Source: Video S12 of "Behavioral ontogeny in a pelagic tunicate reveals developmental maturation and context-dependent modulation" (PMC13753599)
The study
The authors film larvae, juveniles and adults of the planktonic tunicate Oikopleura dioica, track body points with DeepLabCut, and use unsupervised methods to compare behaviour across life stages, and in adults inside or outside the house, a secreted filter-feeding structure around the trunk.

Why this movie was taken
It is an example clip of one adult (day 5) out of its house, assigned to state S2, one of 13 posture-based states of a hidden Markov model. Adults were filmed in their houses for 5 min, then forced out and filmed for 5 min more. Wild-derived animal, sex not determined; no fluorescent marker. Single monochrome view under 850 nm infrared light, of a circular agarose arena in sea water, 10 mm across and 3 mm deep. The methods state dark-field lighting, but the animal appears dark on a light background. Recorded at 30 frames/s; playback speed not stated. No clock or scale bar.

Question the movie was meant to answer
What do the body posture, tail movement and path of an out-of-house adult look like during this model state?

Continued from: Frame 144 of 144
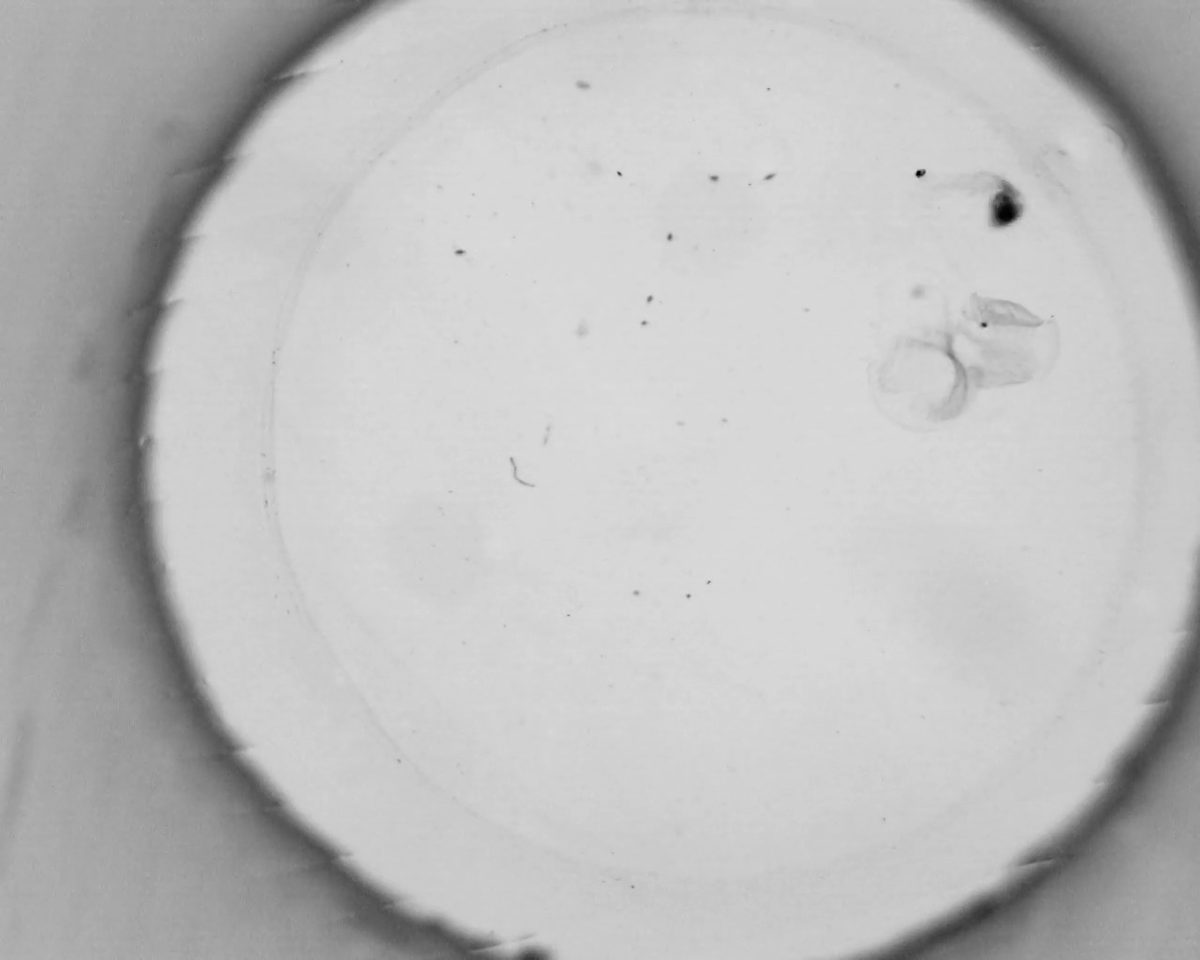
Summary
An adult *Oikopleura* out of its house moves by bending its tail: two muscle bands, probably recruited alternately by the caudal nerve cord, flex an elastic notochord. At real-time playback, the clip lasts about 4.8 s. The animal rested with its tail extended until about 0.6 s (frame 17), beat its tail toward and away from the camera while turning, and then dashed along the arena edge with a wave visible on the tail, ending nearly 4 mm from its start by about 1 s. It coiled its tail near 1.3 s, then paused until about 2.8 s (frame 84) while the tail eased open and settled in an arch. A second bout ran to the end, broken by brief lulls. It began with rapid bend reversals, a coiling turn and a release that carried the trunk toward the discarded house. From frame 99, repeated coils, flicks and sweeps swung the trunk back and forth, with one run of beats dying away step by step (frames 106–114). About 1.5 s of intermittent beating left the trunk only about 0.2 mm from where it had been. Nearby particles moved, as expected from tail-driven stirring.

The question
The movie answers this partly. Its S2 clip shows no single posture: the tail is extended at rest (frames 1–17, probably seen on its broad face, so any arch is hidden), arched at rest (41–84), S-shaped during beating (27, 87, 128) and looped or hooked in strong bends (38, 92, 103, 118). Movement is intermittent, with pauses, abrupt bouts and short lulls. The path combines one fast dash (about frames 24–30), a shorter displacement (90–95), then largely local turning and rocking (99–144). Beats are probably undersampled at 30 frames/s, and the animal rolls and tilts, so in frames 18–25 and 131–140 much of the bending lies out of the image plane. No state label appears in the frames, so one example cannot show which features define S2 or how typical they are.

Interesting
First, coiling pulls the trunk toward the tail and opening pushes it back (frames 38–39, 118–119, 130–132), though the return can be along a different line: the coil at frame 115 left the body about 0.3 mm along the edge. This could be a reorientation manoeuvre, or a failed escape or house-related movement. I am fairly confident of the pattern, not its function. High-speed filming from two views with flow tracking would separate recoil, thrust and turning.

Second, in the second pause the tail opens ever more slowly and then holds an arch (frames 62–84). A passive resting curve, weak one-sided muscle tone or floor contact could explain it; confidence is low, and the first pause cannot serve as a comparison because the tail was seen from another side. Muscle calcium imaging or electrical recording, compared with anaesthetised animals, would test this.

Third, the particle above the probable house drifts toward the animal, followed more slowly by the house itself (about 0.25 mm over the clip), and the particle later passes the trunk. Tail-driven flow is likely; ciliary inflow is less so, since the particle reaches the end of the trunk away from the pharynx, and an unseen mucus link is possible. Confidence is moderate for the drift, low for the cause. Tracer beads, with tail beating or cilia blocked separately, would distinguish these.

